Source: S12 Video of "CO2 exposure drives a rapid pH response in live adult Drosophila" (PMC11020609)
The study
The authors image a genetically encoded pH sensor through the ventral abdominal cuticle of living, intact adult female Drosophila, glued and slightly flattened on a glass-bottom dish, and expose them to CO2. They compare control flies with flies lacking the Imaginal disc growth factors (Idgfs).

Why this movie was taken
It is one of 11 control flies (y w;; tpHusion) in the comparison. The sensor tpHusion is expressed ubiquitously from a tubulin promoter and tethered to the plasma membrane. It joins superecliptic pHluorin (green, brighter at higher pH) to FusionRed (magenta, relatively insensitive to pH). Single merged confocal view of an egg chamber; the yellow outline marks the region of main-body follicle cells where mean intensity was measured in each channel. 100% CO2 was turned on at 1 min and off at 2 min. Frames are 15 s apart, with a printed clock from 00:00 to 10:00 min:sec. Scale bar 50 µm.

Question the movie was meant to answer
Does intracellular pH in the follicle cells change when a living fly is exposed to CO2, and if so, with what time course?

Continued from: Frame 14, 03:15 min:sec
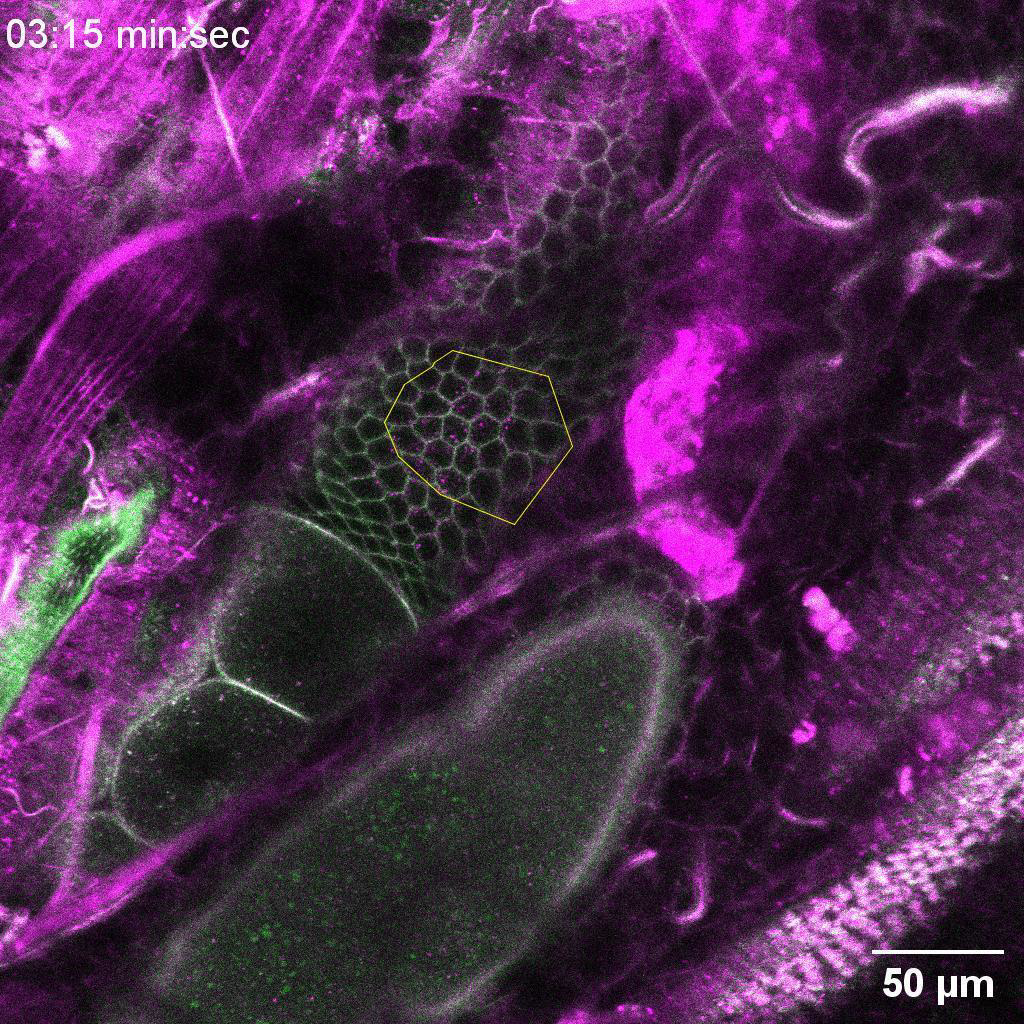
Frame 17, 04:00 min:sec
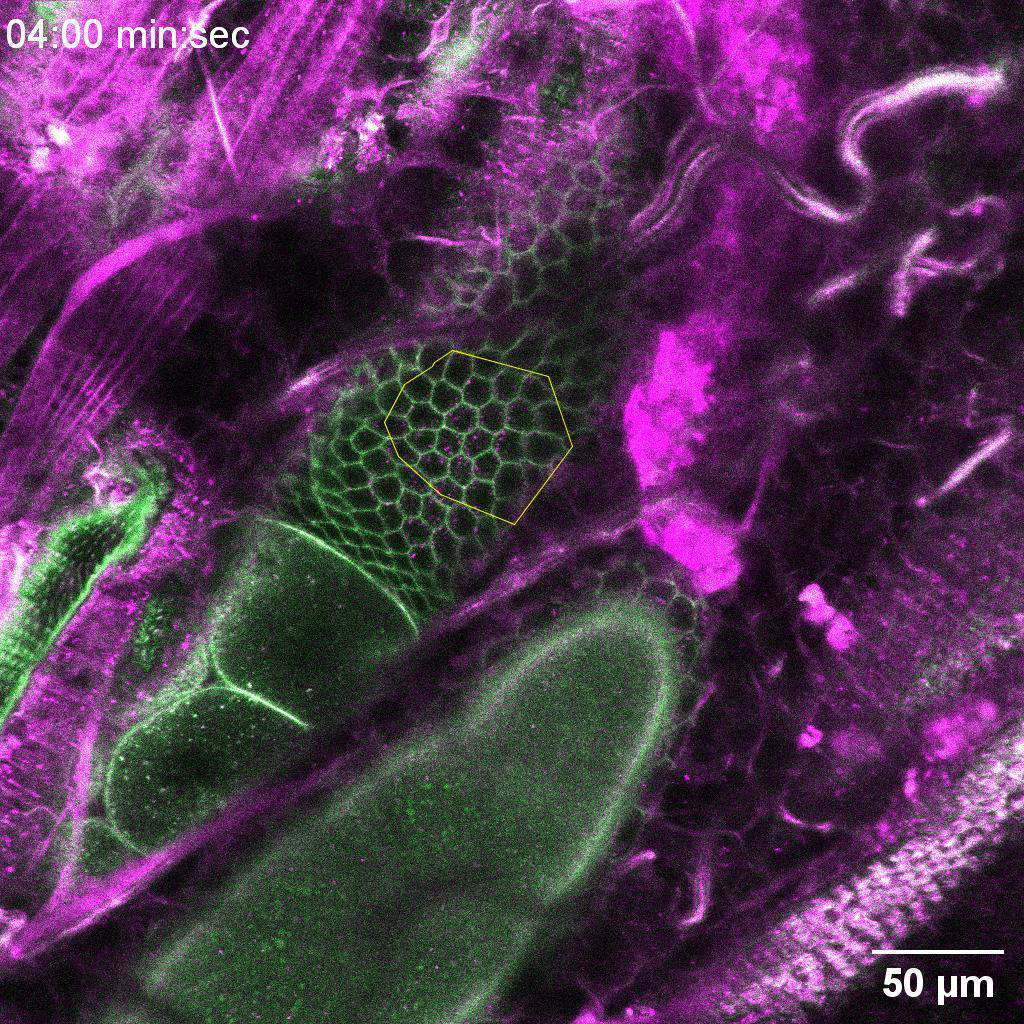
The follicle cells and germline are still recovering two minutes after CO2 was switched off. pHluorin gains on FusionRed step by step: in the measured sheet it has climbed from about two thirds of its starting value at 03:15 to about nine tenths, and the steps are getting smaller. The pH drop was mostly complete within 30 s, so this slower climb fits residual CO2 washout plus transporter-driven acid extrusion. The ratio is still slightly below baseline, with no overshoot so far.

Nurse-cell membranes recover in parallel, from about 63% to 90% of their starting value, closely matching the follicle cells beside them. Very large germline cells and small epithelial cells therefore show no clear difference in clearing acid, as expected if gas leaving the ovary sets the common pace. Follicle-cell puncta stay FusionRed-dominated, as expected of acidic organelles.

The neighbouring oocyte's rim and interior haze brighten in the pHluorin channel as well, having dimmed with CO2, so much of that signal probably comes from the sensor rather than yolk autofluorescence; a focal shift could add to it.

The chambers move only a few micrometres while nearby probable tracheae flex slightly. The ovary can therefore also be quiet without CO2, so stillness alone does not prove muscle suppression.

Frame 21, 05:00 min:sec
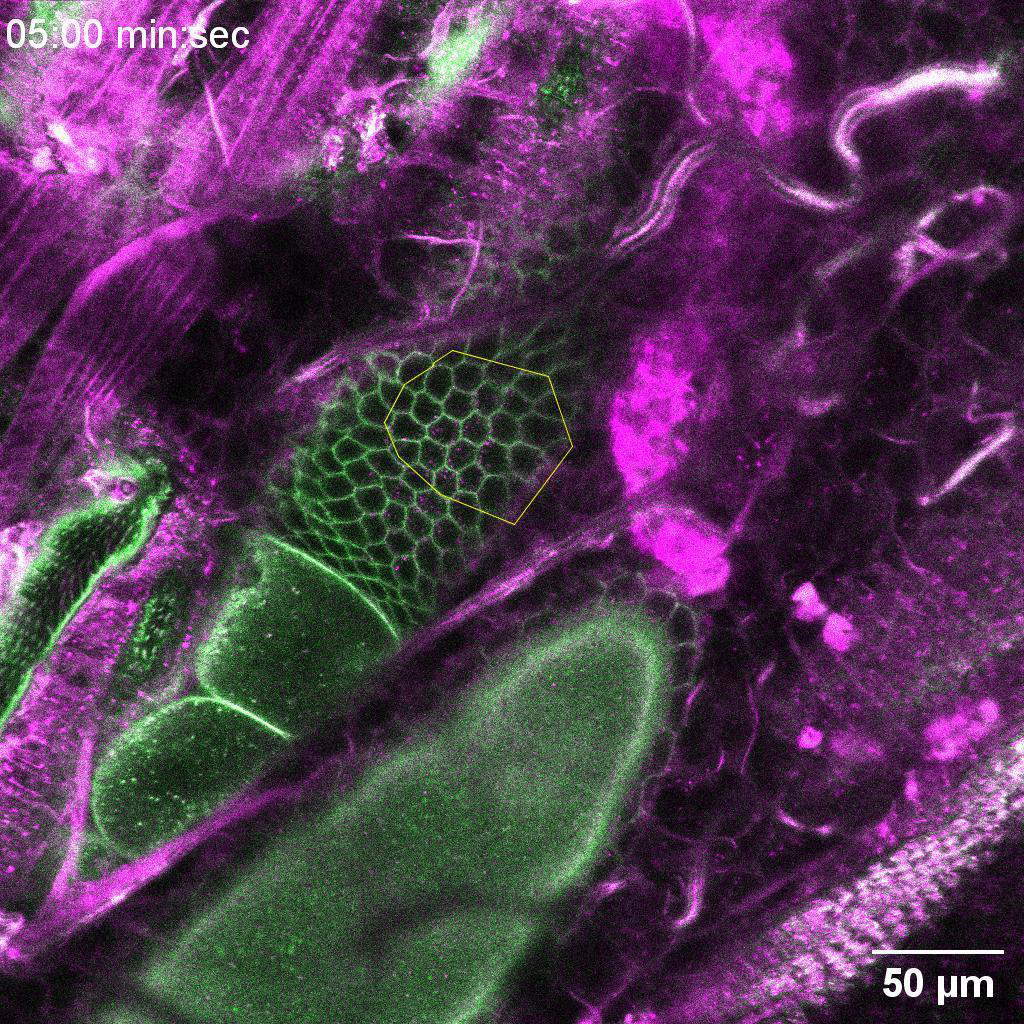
The measured follicle cells have reached a plateau three minutes after CO2 was switched off, while nearby cells finish recovering. pHluorin relative to FusionRed in the measured region peaks at about 04:15, at some 93% of its starting value, and then dips by a few percent as more posterior cells slide beneath the outline. The narrow cells beside the nurse cells and the nurse-cell membranes still gain 7–12% and end close to their own starting values. Most CO2 has probably left by now, so slow acid-base transport could account for this late phase. Nothing here exceeds baseline.

The nurse cells also brighten in pHluorin as a haze with puncta inside. Their puncta are pHluorin-rich, unlike the FusionRed-dominated follicle puncta, so they may be less acidic vesicles, although a shift in focus or autofluorescence could contribute.

The chambers stay nearly still until 04:45. By 05:00 the measured chamber slides about 7 µm toward its nurse-cell end, its neighbour about 5 µm the same way, and the FusionRed-rich tissue behind them about 4 µm, while the body-wall muscle holds still. The shared direction fits a common push or pull better than a contraction confined to one ovariole.

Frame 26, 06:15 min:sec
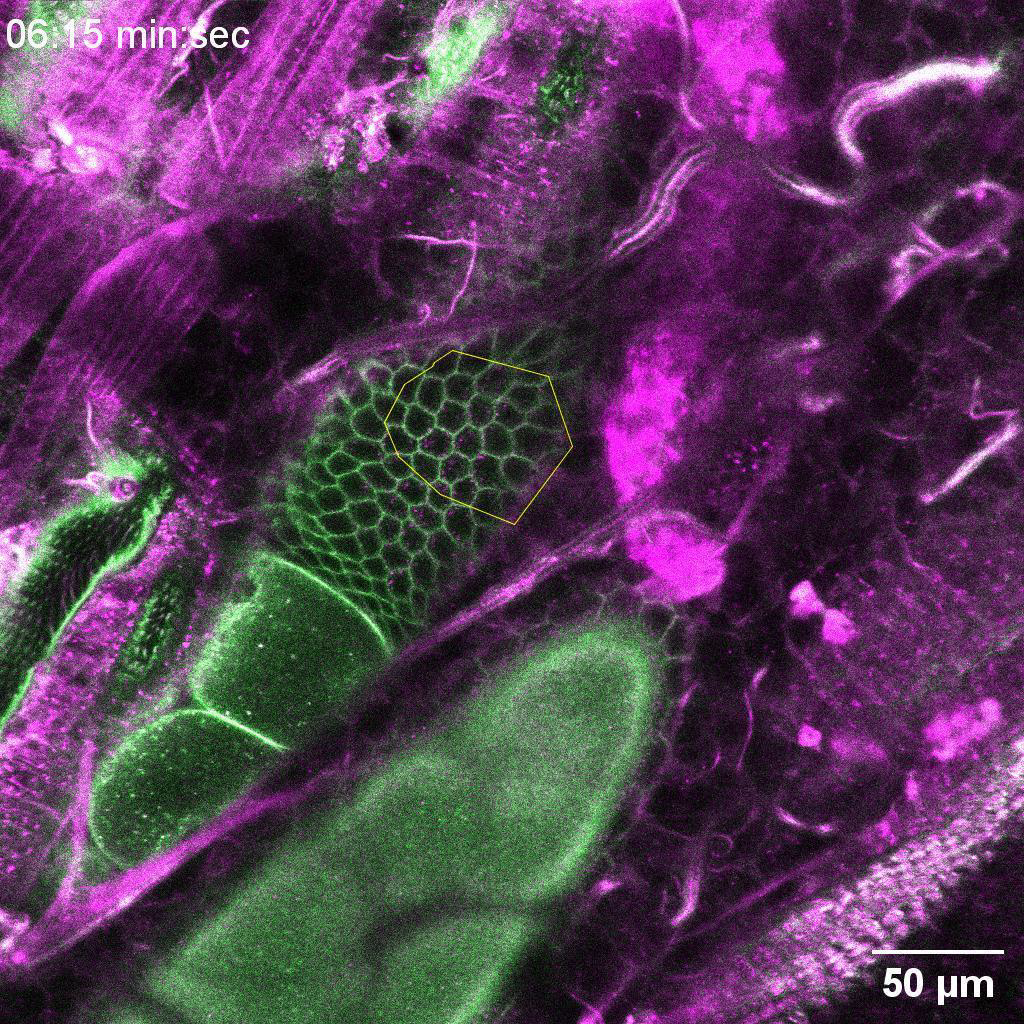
The follicle cells have stopped visibly changing pH, with acid entry and removal apparently in balance four minutes after CO2 was switched off. pHluorin stays ahead of FusionRed in the measured sheet, at a level that changes by only 1–2% from 05:00 and lies a little below baseline; the narrow cells and nurse-cell membranes sit within a few percent of theirs. The fast recovery is over, and this plateau looks like a return close to baseline rather than an overshoot.

The neighbouring oocyte's interior brightens in the pHluorin channel and, less strongly, in FusionRed. Because both reporters rise, a new focal depth explains much of it, although late pH recovery in so large a volume could contribute.

Between 05:45 and 06:00 both chambers creep about 6–7 µm anteriorly while the FusionRed-rich tissue behind them moves only about 2 µm and the body-wall muscle stays still; the measured chamber then rebounds slightly. At 06:00 the nurse-cell boundary ripples and the tissue strip between the chambers thickens, suggesting a sheath contraction. A strip contracting between the two chambers could pull both the same way.

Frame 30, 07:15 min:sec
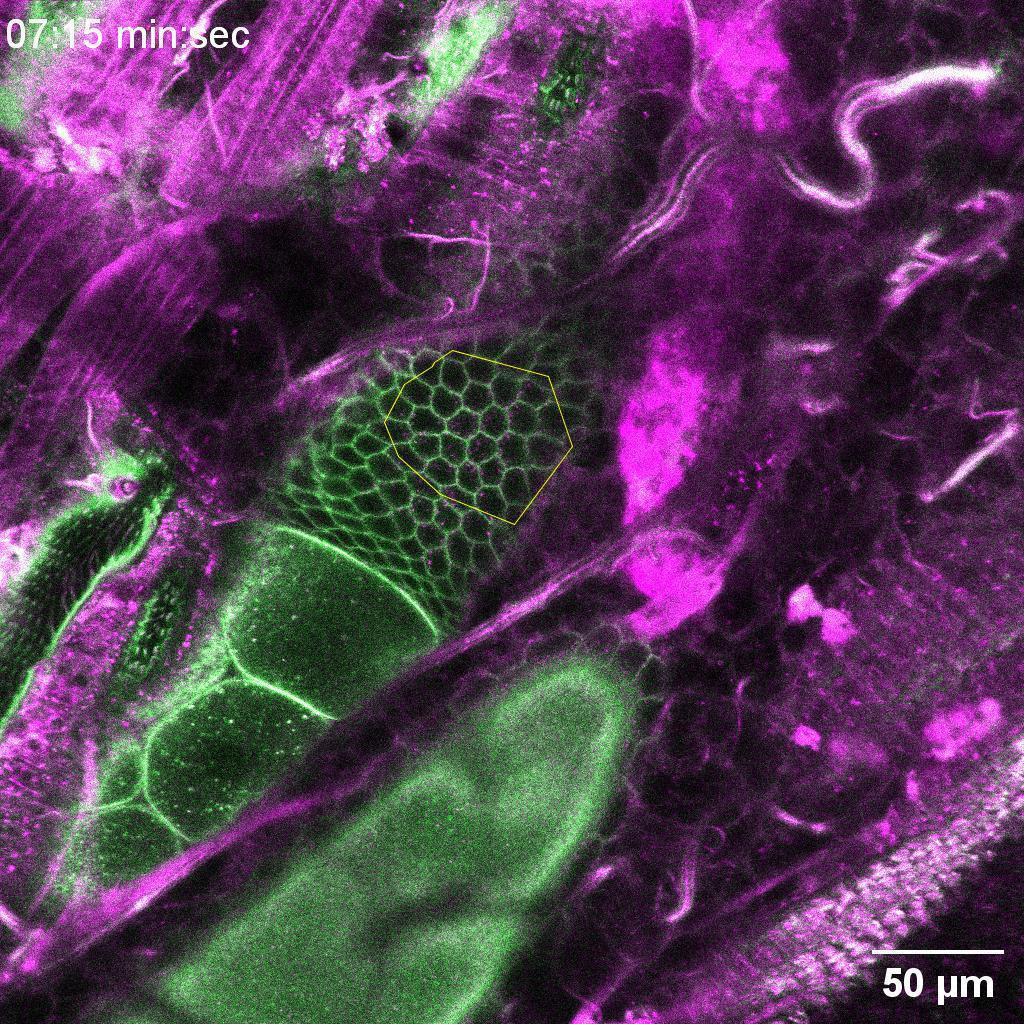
The follicle cells hold their recovered pH while the ovary contracts again. pHluorin keeps its lead over FusionRed along their membranes up to 07:00, with no steady rise or fall, and acid production and removal therefore still look balanced five minutes after CO2 was switched off. Nurse-cell membranes also remain pHluorin-rich.

Between 07:00 and 07:15, after 45 s of little movement, the measured chamber lurches about 18 µm posteriorly while its neighbour slides about 20 µm anteriorly. Body-wall muscle holds still, and the FusionRed-rich tissue behind them moves only a few micrometres. A single push from gut or oviduct fits this poorly; separate sheath contractions in neighbouring ovarioles are more likely. Both shared and independent forces therefore probably move the chambers at different times.

The lurch brings a third nurse cell into view, and follicle cells beside the nurse cells look more tightly packed, through compression or tilt. A probable trachea bends into an S without visibly breaking, suggesting slack that tolerates organ movement.

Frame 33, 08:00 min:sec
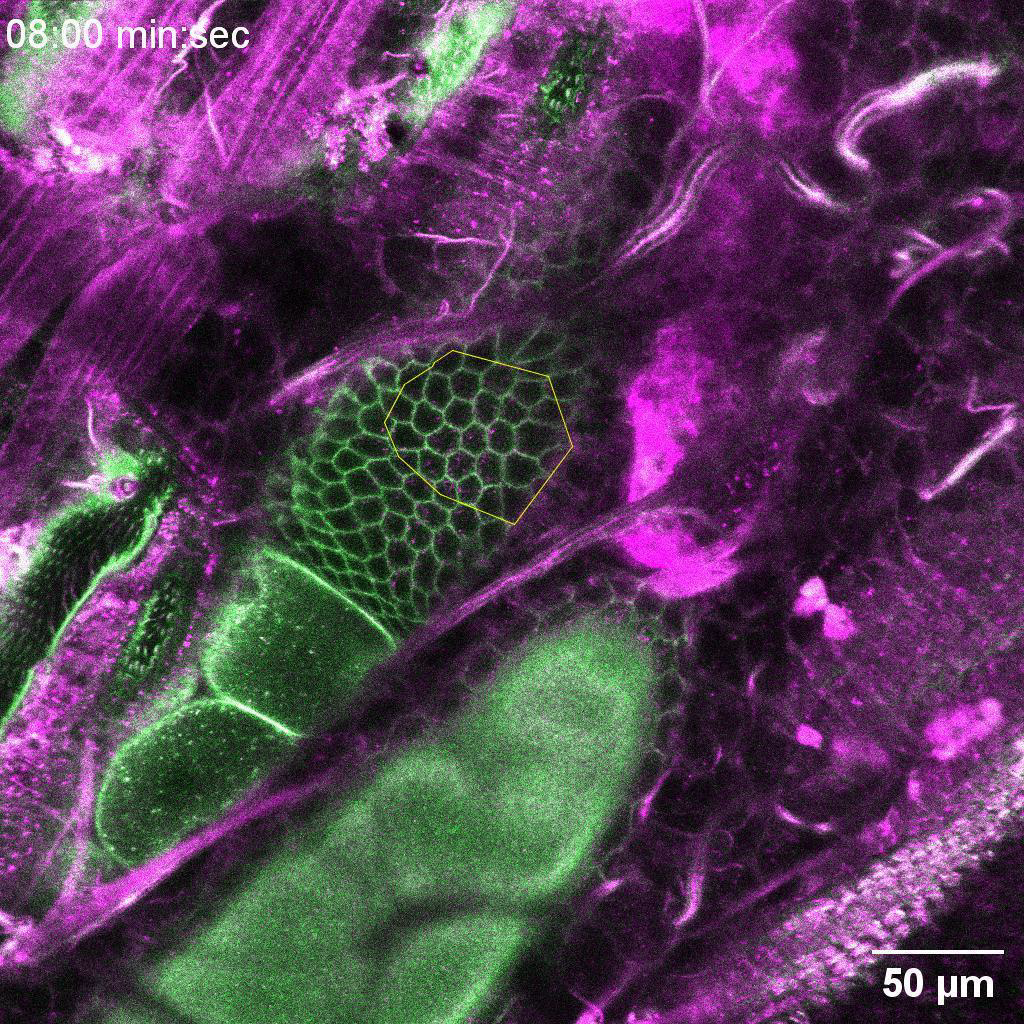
The follicle cells keep their recovered pH six minutes after CO2 was switched off, while the ovary keeps moving. pHluorin still leads FusionRed along follicle and nurse-cell membranes. Outlines in the measured region look slightly paler at 07:45 and 08:00, but more FusionRed-rich puncta appear there too, so a deeper focal plane is a likelier cause than renewed acidification.

The measured chamber drifts a little further posteriorly by 07:30, slides about 24 µm toward its nurse-cell end by 07:45, then nearly stops. Its neighbour first retreats anteriorly, then advances posteriorly, mainly after 07:45. These opposed, differently timed movements strengthen the case for separate sheath contractions. The FusionRed-rich tissue behind them narrows and bends, either contracting itself or being deformed by the chambers.

The third nurse cell leaves view, and follicle cells beside the nurse cells broaden again. Their tight packing at 07:15 was therefore reversible compression or tilt, rather than lasting cell rearrangement.

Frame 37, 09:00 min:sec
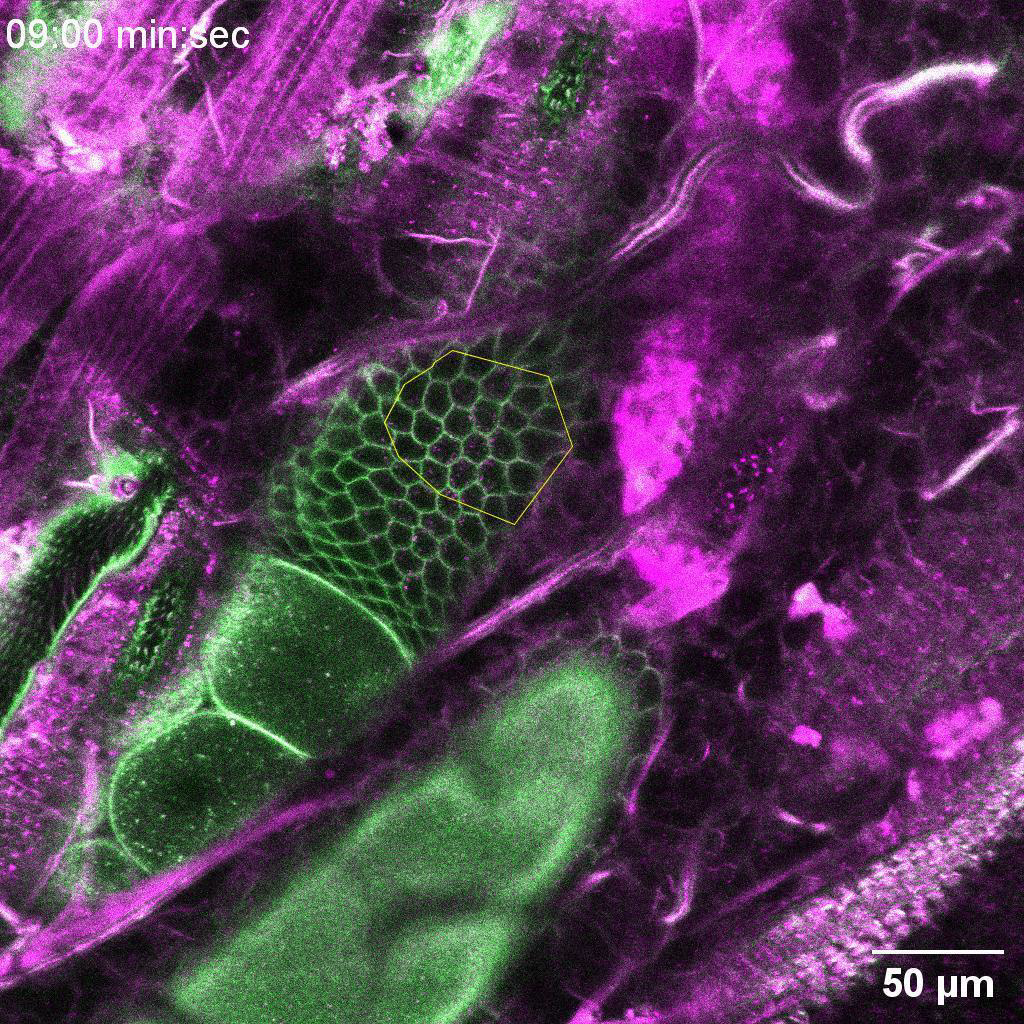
The follicle cells hold their recovered pH seven minutes after CO2 was switched off. pHluorin still leads FusionRed in the sheet and nurse cells. The paler outlines seen around 08:00 do not progress, so they are unlikely to mark renewed acidification. The middle of the measured region still has FusionRed-rich puncta, as a deeper focal plane would give.

The neighbouring chamber keeps cycling: it creeps about 10 µm posteriorly by 08:45, squeezing the FusionRed-rich tissue behind it, then snaps back about 24 µm anteriorly by 09:00. That tissue follows by less than half as much and broadens again, which fits deformation by the chamber, though its own contraction remains possible. The measured chamber instead shifts only about 6 µm sideways toward its neighbour as the neighbour withdraws. Its nurse-cell boundary lengthens and a third nurse cell reappears, through tilt or shape change. Separate sheath contractions, with passive coupling between crowded organs, explain this better than one shared push.

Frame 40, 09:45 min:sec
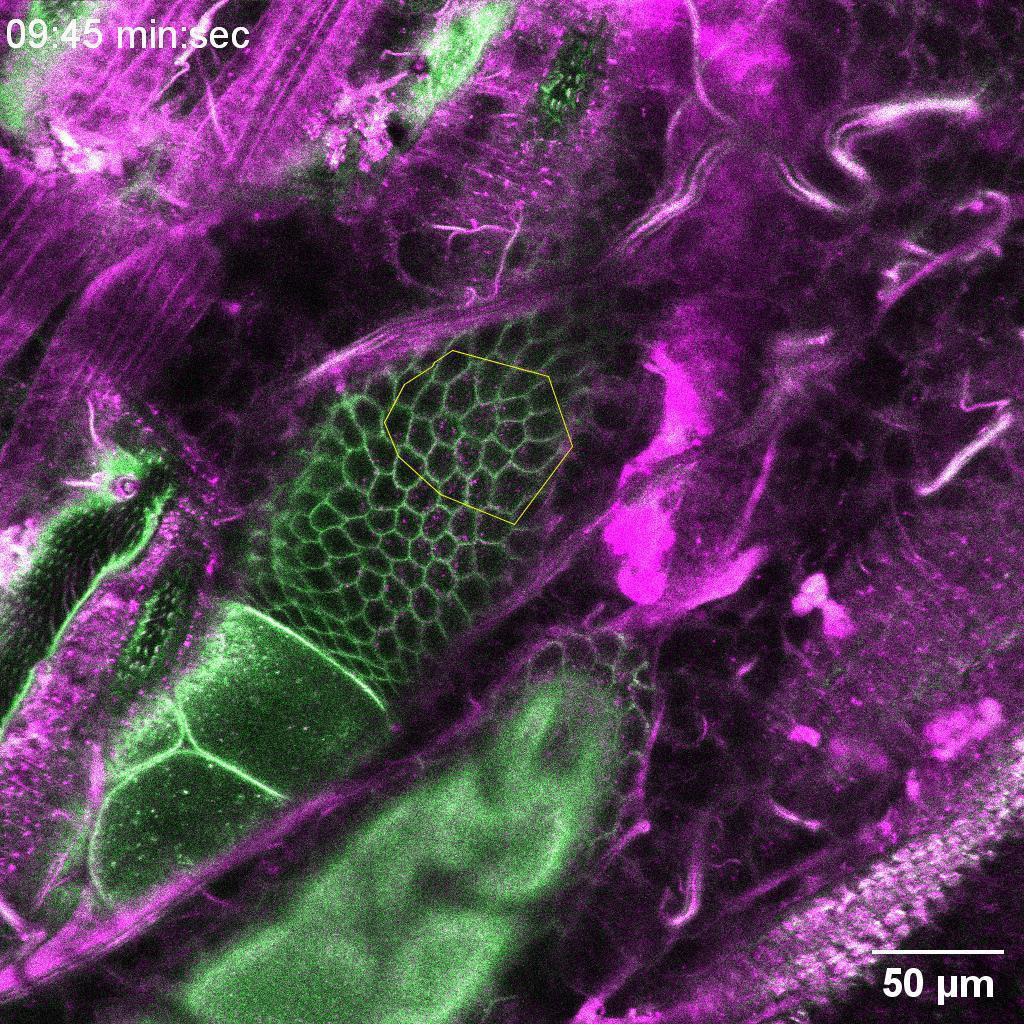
The follicle cells still hold their recovered pH nearly eight minutes after CO2 was switched off. pHluorin leads FusionRed in the narrow cells and nurse cells. The measured region turns paler only at 09:45, as the tissue jumps and more FusionRed-rich puncta appear, so a deeper section is likelier than renewed acidification.

The ovary is nearly quiet until 09:30, with the measured chamber creeping only 3–4 µm. By 09:45 that chamber slides about 17 µm further toward its nurse-cell end, while a muscle-like band and branched probable trachea on its far side move about 12 µm the other way. This shear between adjacent structures again fits locally timed sheath contractions better than one shared push.

The FusionRed-rich tissue behind the chambers narrows and bends although the neighbour's posterior tip shifts only several micrometres. Squeezing by the neighbour alone, favoured at 09:00, therefore looks insufficient; its own contraction or pulling by attached tissue probably contributes.

